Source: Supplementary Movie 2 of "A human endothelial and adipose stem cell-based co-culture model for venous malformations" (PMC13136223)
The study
The authors grow human endothelial cells together with human adipose tissue-derived stem cells (hASCs) to model venous malformations, most of which are caused by mutations in the endothelial receptor TIE2. They compare endothelial cells with different TIE2 genotypes.

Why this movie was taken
It follows the mutant co-culture live; a companion movie shows control endothelial cells expressing GFP only. Here human umbilical vein endothelial cells (HUVECs) were retrovirally transduced to express GFP and, as a separate protein, TIE2 L914F, a gain-of-function mutation. They were seeded on top of hASCs and given vascular stimulation medium. GFP (green) marks the HUVECs; no label is described for the hASCs. Single panel, confocal maximum intensity projections of Z-stacks, 10x objective. Imaging began immediately after endothelial seeding and ran for five days; the stated interval is 20 min, and the printed clock runs from 0.0 to 120.3 h. Scale bar 200 µm. The final frame is black apart from its labels.

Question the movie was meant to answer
How do endothelial cells carrying TIE2 L914F move and arrange themselves over five days in co-culture with hASCs?

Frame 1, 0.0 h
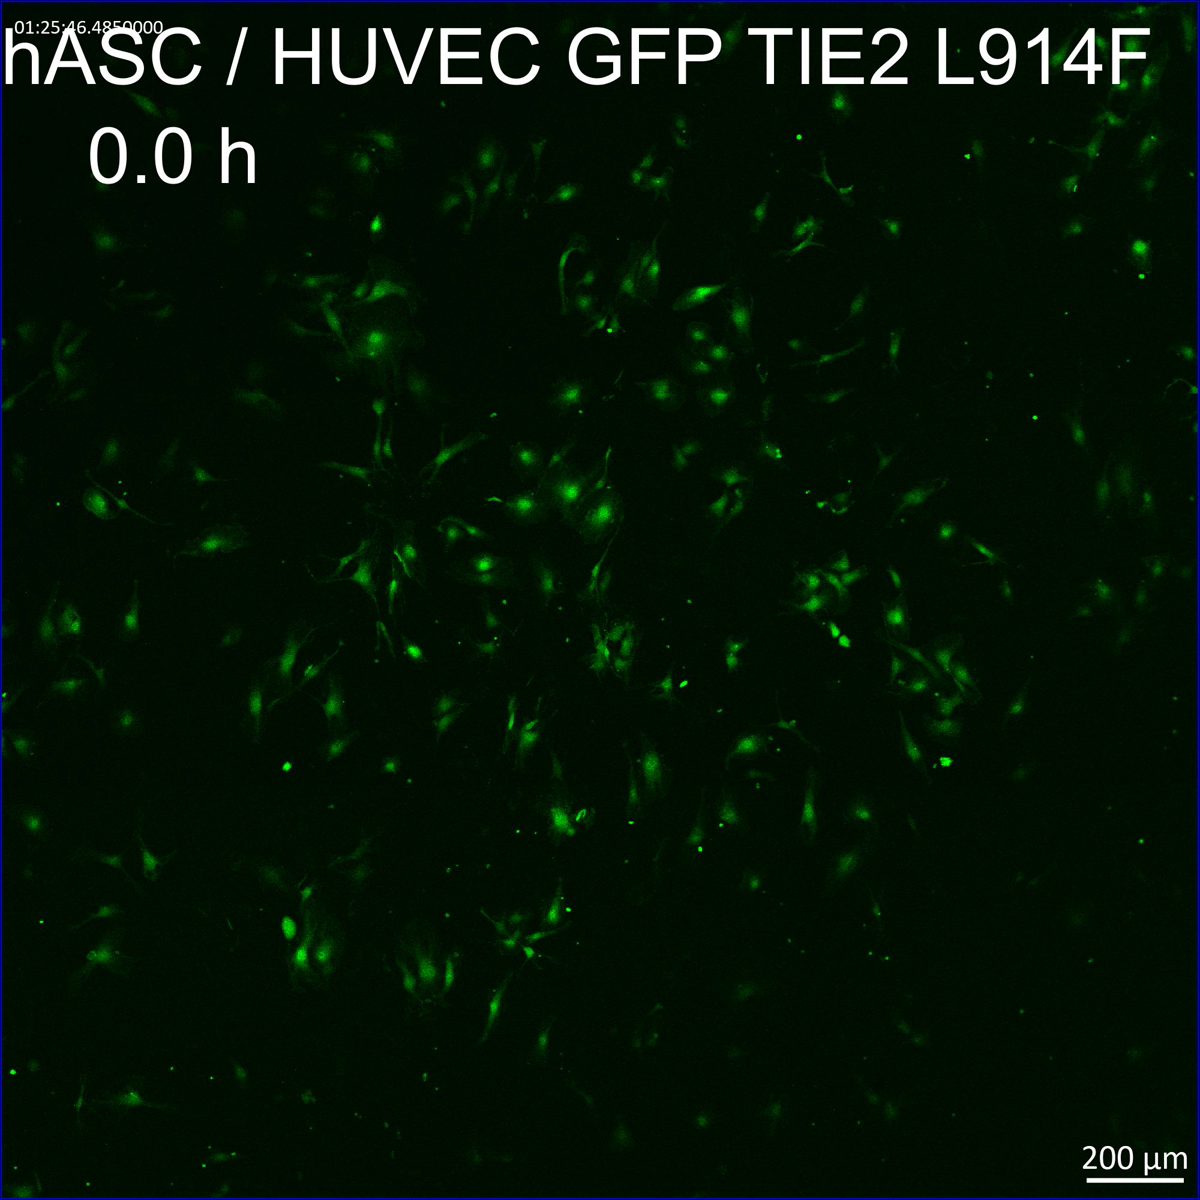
The system is a two-cell model of a small vessel bed: HUVECs seeded on hASCs, unlabelled support cells that presumably occupy the dark ground between them. In similar co-cultures, stromal cells supply matrix and growth factors, while endothelial cells migrate, adhere to one another through junctions and align into cords. TIE2 is the endothelial receptor for angiopoietins, normally helping to keep vessels stable and quiescent. The L914F substitution in its kinase domain makes it signal without needing ligand, and in other work this drives AKT, alters endothelial shape and matrix, and disturbs support-cell recruitment. The movie asks what that signalling does to movement and assembly; GFP is a separate protein, so it marks the HUVECs but not TIE2 location or activity.

The HUVECs have already attached but have not built a network. Many are spread or spindle-shaped with thin protrusions, so adhesion and cytoskeletal polarisation must have begun before the clock's zero. Most lie singly, while others touch in loose groups of several cells, which may reflect uneven seeding or early cell-cell adhesion. A few compact, very bright bodies are probably unspread or dying cells, and the smallest specks fragments. Whether the mutation already shapes these cells cannot be judged without the control.

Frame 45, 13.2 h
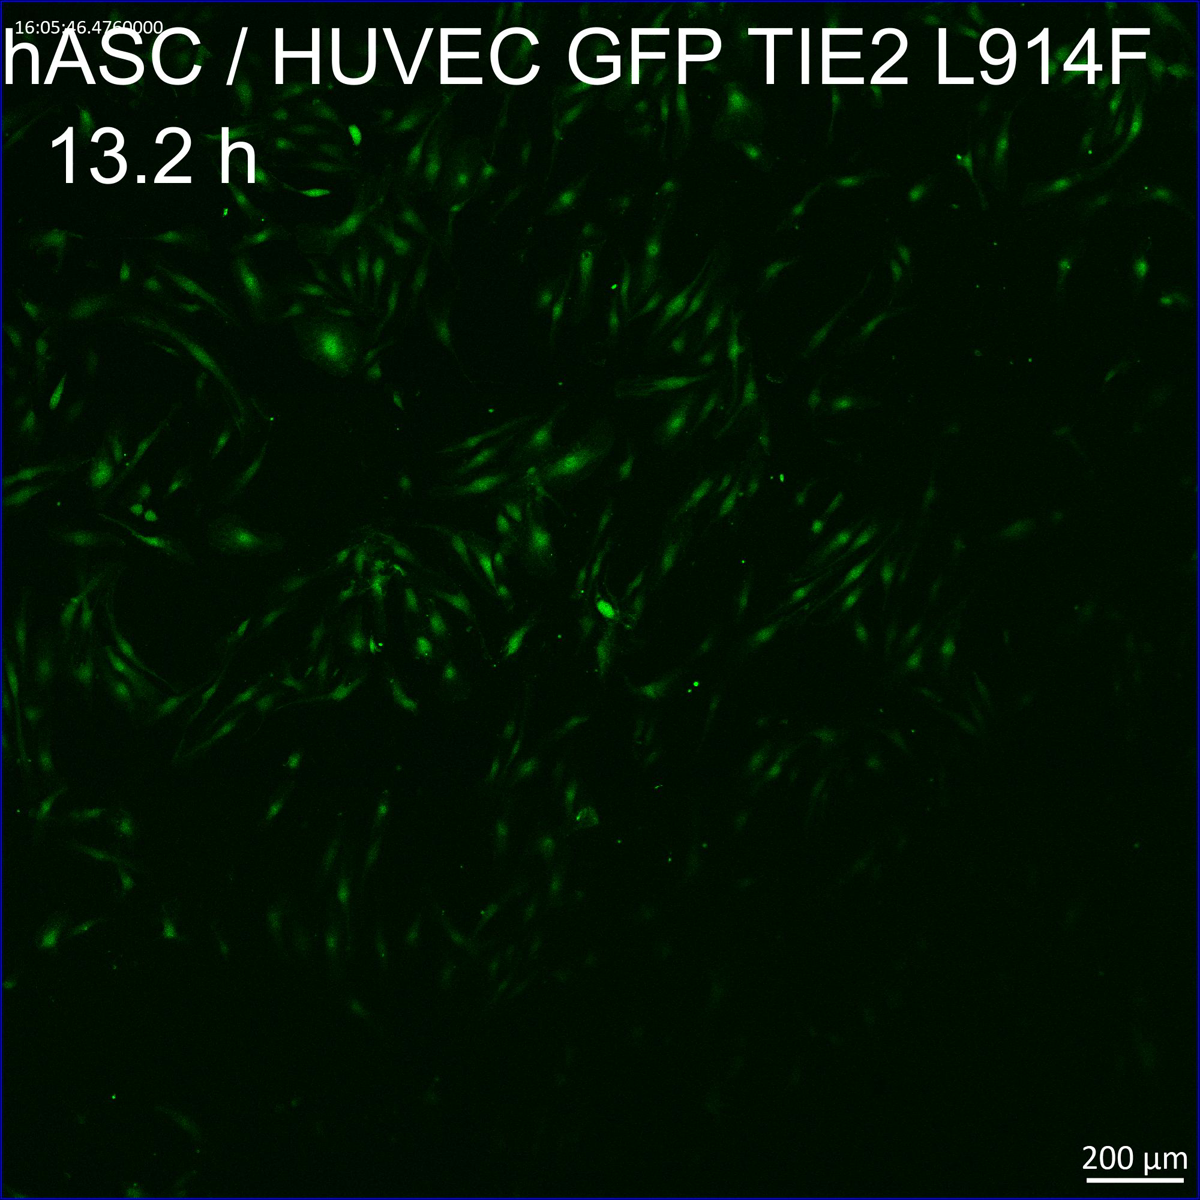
The HUVECs have shifted from scattered attachment to collective alignment. Rounded and irregular cells become spindles within the first 2 to 5 h, and by 6.6 h neighbours lie parallel in streams, arcs and fans. After that the pattern changes more slowly, as cells shuffle within groups and large gaps stay free of HUVECs. Many neighbours remain separate, so this is shared orientation rather than a continuous cord network.

Polarised migration along a common substrate would explain it: the unlabelled hASCs and their matrix probably offer oriented tracks, with brief endothelial contacts reinforcing direction. In the GFP-only companion culture, HUVECs also become spindles over these hours, but nearest neighbours show no shared orientation at 6.6 h and only a weak one at 13.2 h. Strong alignment therefore goes with the mutant culture, where active TIE2 could promote it through AKT and the cytoskeleton. That culture also began with roughly 40% more cells in view, and crowding alone could help cells align.

More cells now populate the upper and central groups, through division, arrival or both. Signal fades toward the lower edge, where focus drift could mimic cell loss. One broad, spread cell persists among the spindles, so the response is not uniform.

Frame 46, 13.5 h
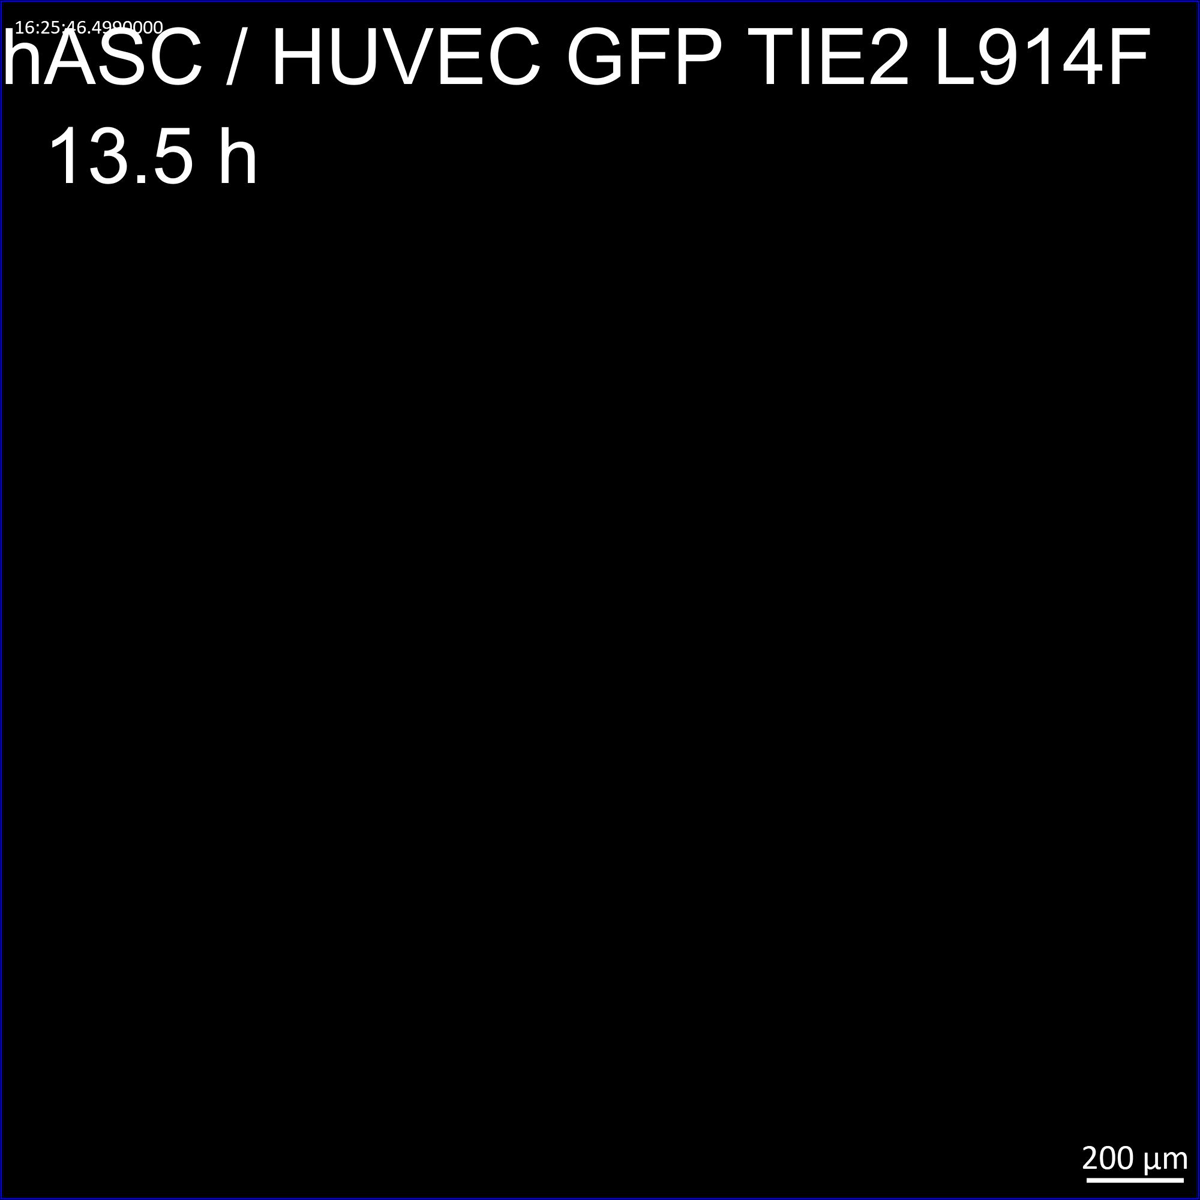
The HUVECs cannot be followed at this time point, and nothing suggests that they died or switched off GFP. Every cell, bright fragment and trace of background disappears together within 20 min, which points to a missed or blank acquisition rather than a cell response.

Biology would be slower and patchier. GFP is a stable protein that typically persists for many hours, so even a complete stop in its synthesis would dim cells gradually. Death or detachment would probably leave rounded bodies, debris and some survivors, and rapid lysis would be unlikely to remove the fragments and background as well.

The aligned streams of 13.2 h are therefore probably still in place. Endothelial cells in other cultures crawl at roughly tens of micrometres per hour, so 20 min should shift each by about a cell width or less. If imaging resumes, cells reappearing near their former positions would confirm this. The blank frame says nothing about TIE2 L914F.

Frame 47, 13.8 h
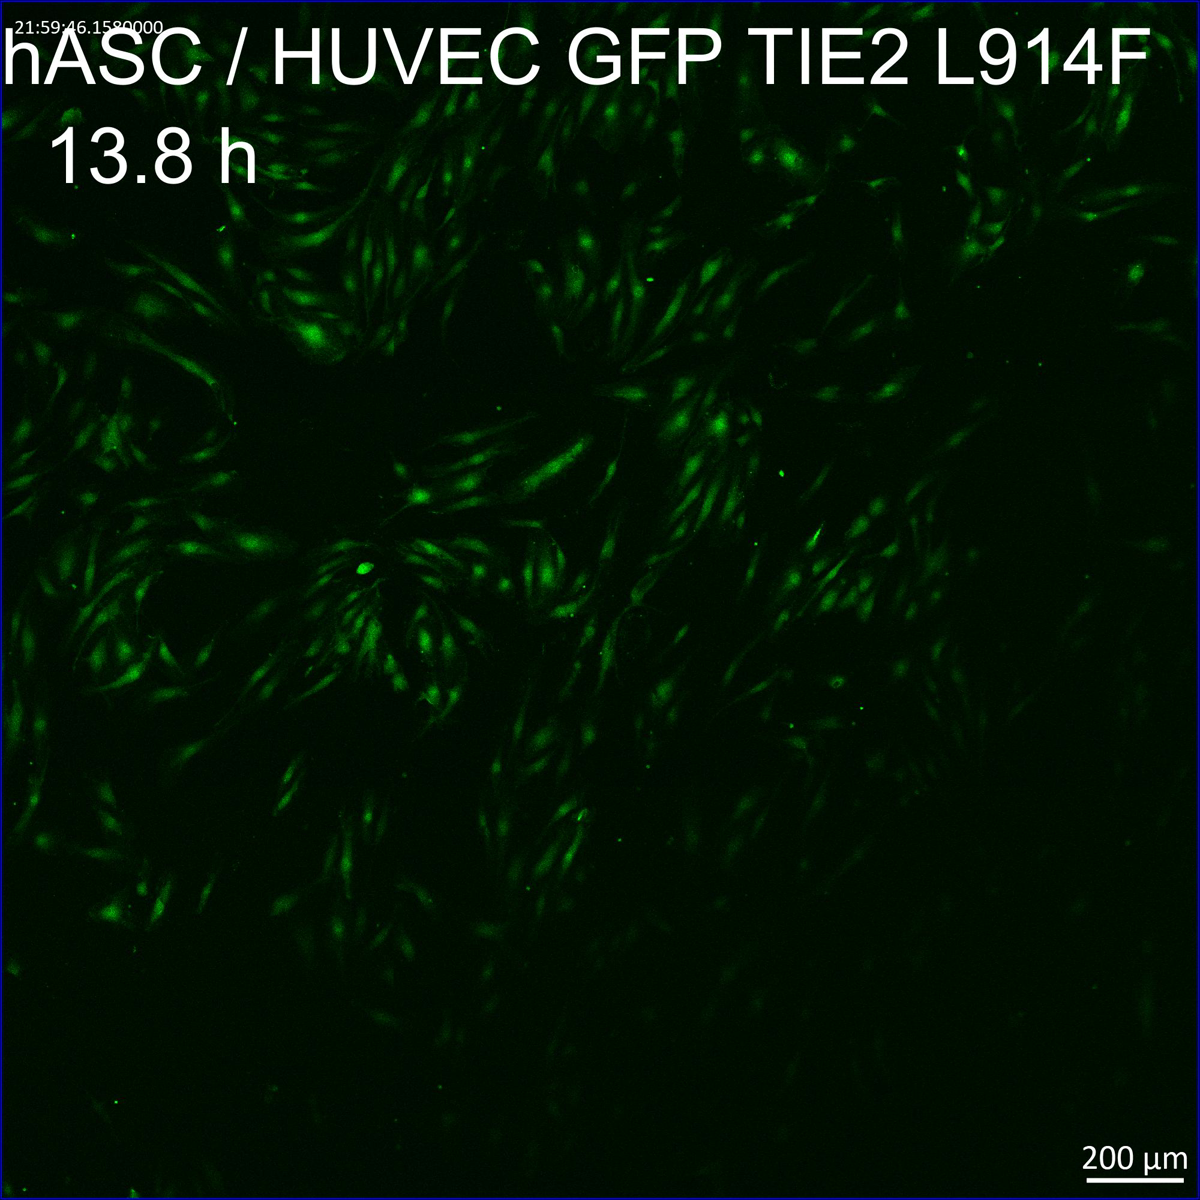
The HUVECs are alive, attached and more strongly aligned than at 13.2 h, so the blank frame was an interrupted acquisition rather than a death or loss of GFP. The companion culture's image stops part-way through its tiles at the same moment, which supports this. By the small time stamp, about 5.9 h separate the two visible frames, so these cells had hours, not minutes, to rearrange.

They keep the main streams, arcs, large gaps and a broad, spread cell among narrow ones, but neighbours now lie more parallel, the upper and central groups hold more cells, and the few cells that lay in the central gap have left it. Persistence of the pattern while cells move suggests stable cues, probably adhesion to the hASC layer and its matrix. Thin processes reach into some gaps, but neighbours remain mostly separate and no continuous cord has formed.

A compact, very bright body now lies in the fan; it could be a cell rounding up to divide or a stressed one. The dim lower region still cannot distinguish sparse cells from poor focus.

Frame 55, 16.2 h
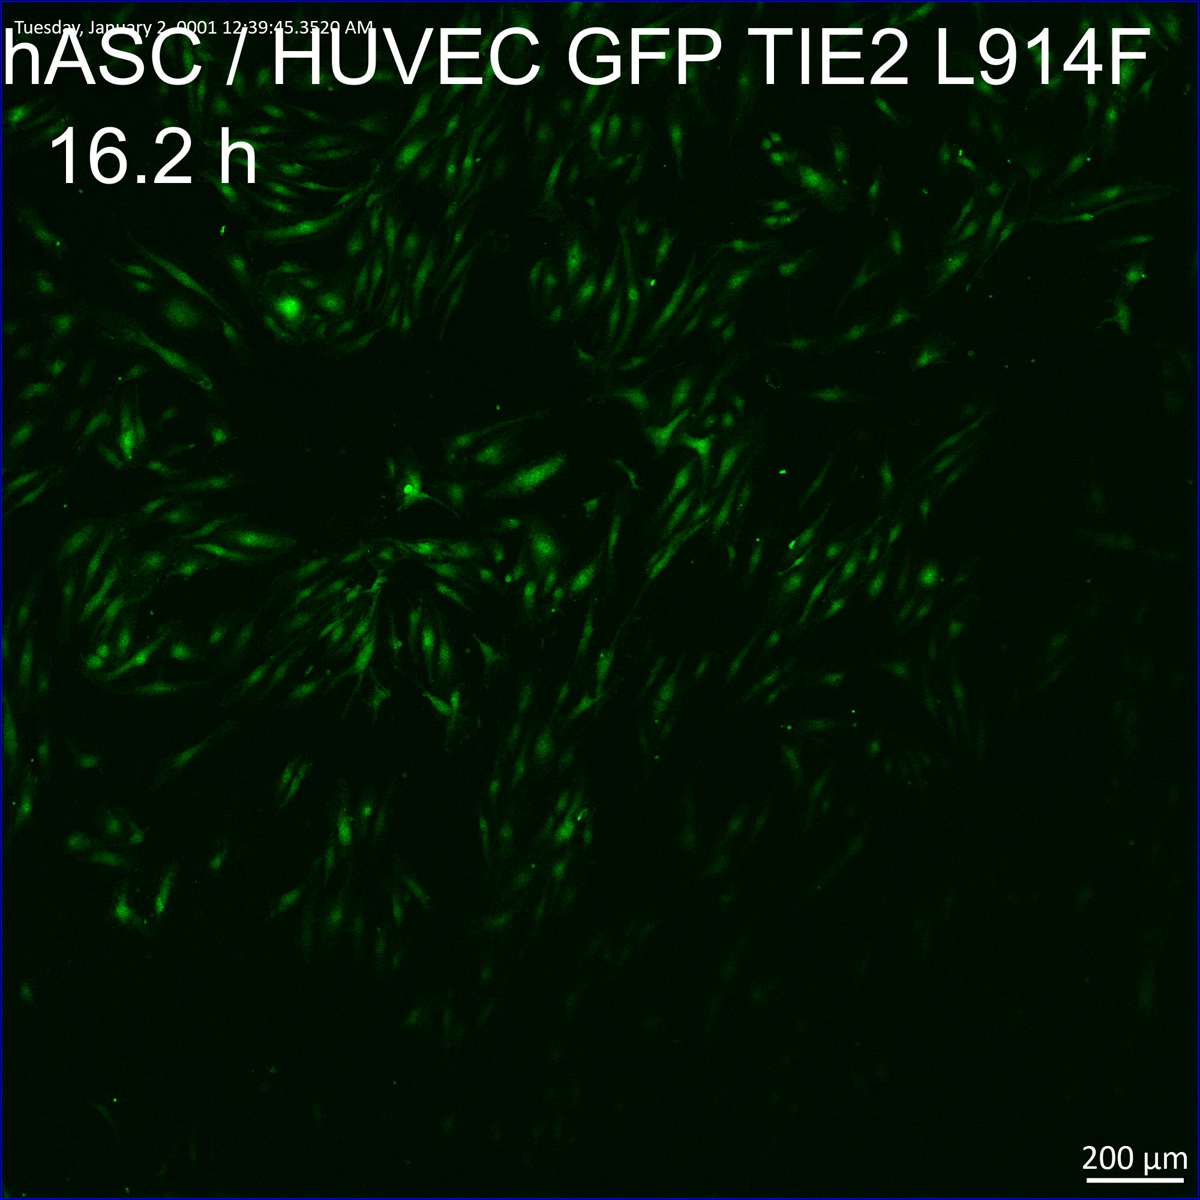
The HUVECs are remodelling within an established pattern: streams, arcs and the large HUVEC-free gap persist, while individual cells change shape and shift by up to a few tens of micrometres. Several cells below the fan and in the central stream now send out multiple protrusions, suggesting that they are probing several directions, while a long cell bordering the gap pulls back its tip. Contacts therefore probably keep turning over, and there is still no continuous cord network.

At least one HUVEC divides. Beside the fan, a cell rounds up by 14.4 h, becomes a touching pair of compact, bright bodies at 14.7 h, and re-spreads as two cells by about 15.3 h, the sequence and speed expected of mitosis. So part of the filling of these groups comes from proliferation. The compact body in the fan is gone by 14.7 h, leaving flattened spindles, and another appears briefly in the left group at 15.9 h; either could be a division too. A cell at the gap edge becomes compact and bright but keeps its processes, so contraction, stress or overlap remain possible there.

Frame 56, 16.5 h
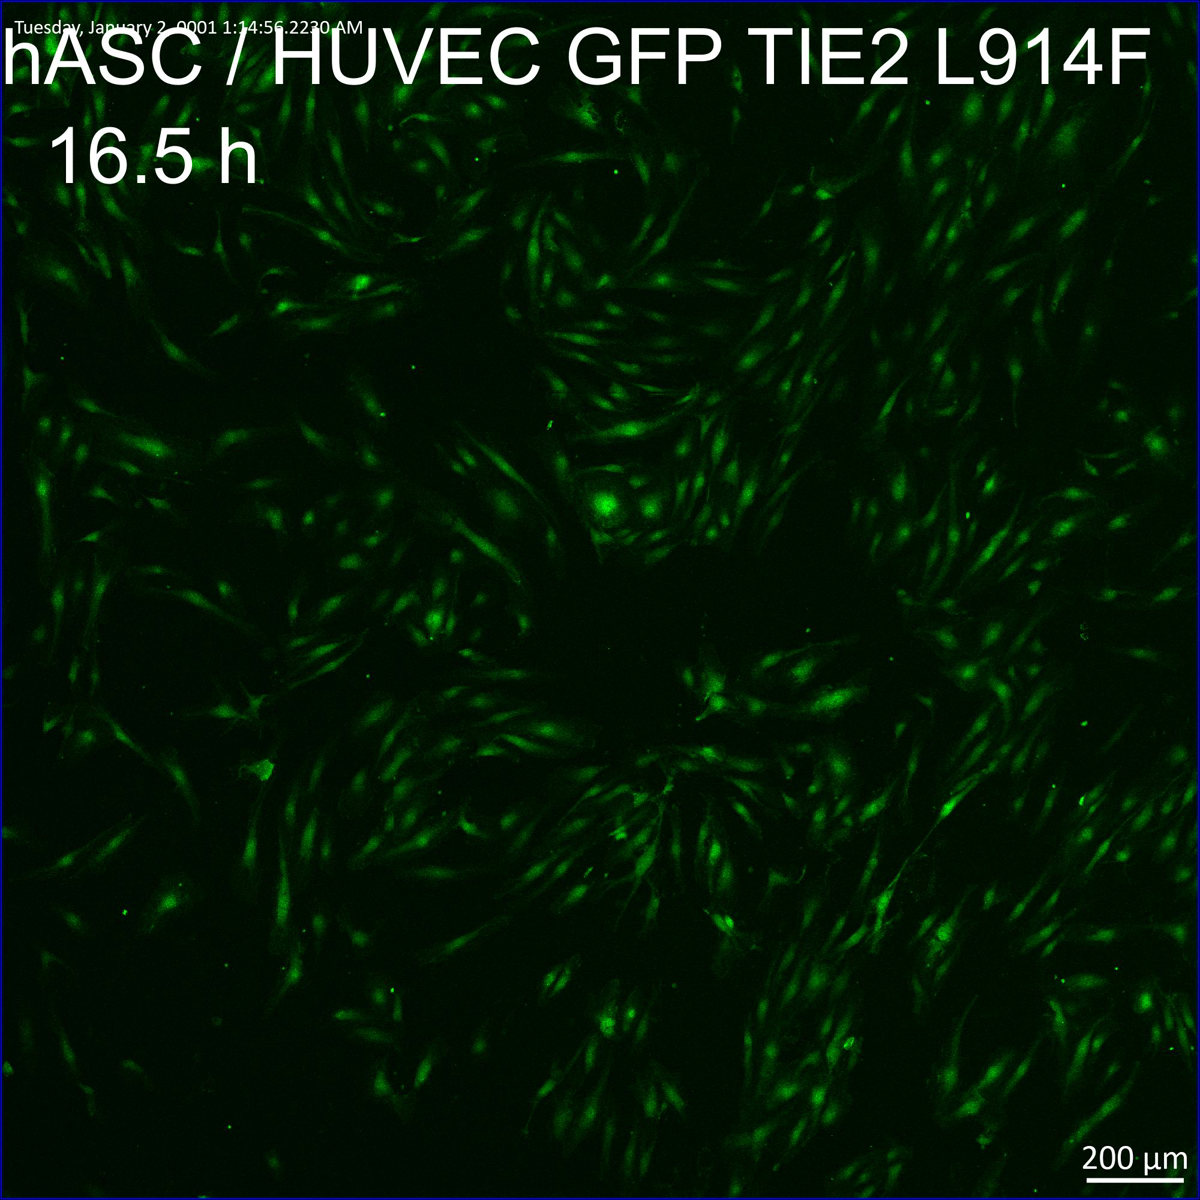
The HUVECs have not migrated en masse: the gap, the fan, the bright cell encircled by curved neighbours and the broad, spread cell have all moved together by about 750 µm and turned by about 6 degrees, keeping their spacing. Cells crawling independently could not do this within the 35 min on the small time stamp, and the rotation points to the culture itself being handled. The companion culture's field jumps and turns at the same time, which fits. Cells newly seen along the upper and left sides were already there, and cell counts before and after are not comparable.

Relative to their neighbours, the HUVECs barely change, keeping their parallel spindles and empty gaps, with no continuous cords. The compact cell at the gap edge has lost its intense bright spot but keeps its spread processes, which favours transient contraction or overlap over death, although a shed fragment is possible.

Aligned spindles now show clearly below the central stream, where signal was faint, so the earlier uncertainty largely resolves: in the overlapping part, the dimness reflected focus or illumination rather than missing cells. The alignment therefore extends across most of the culture.

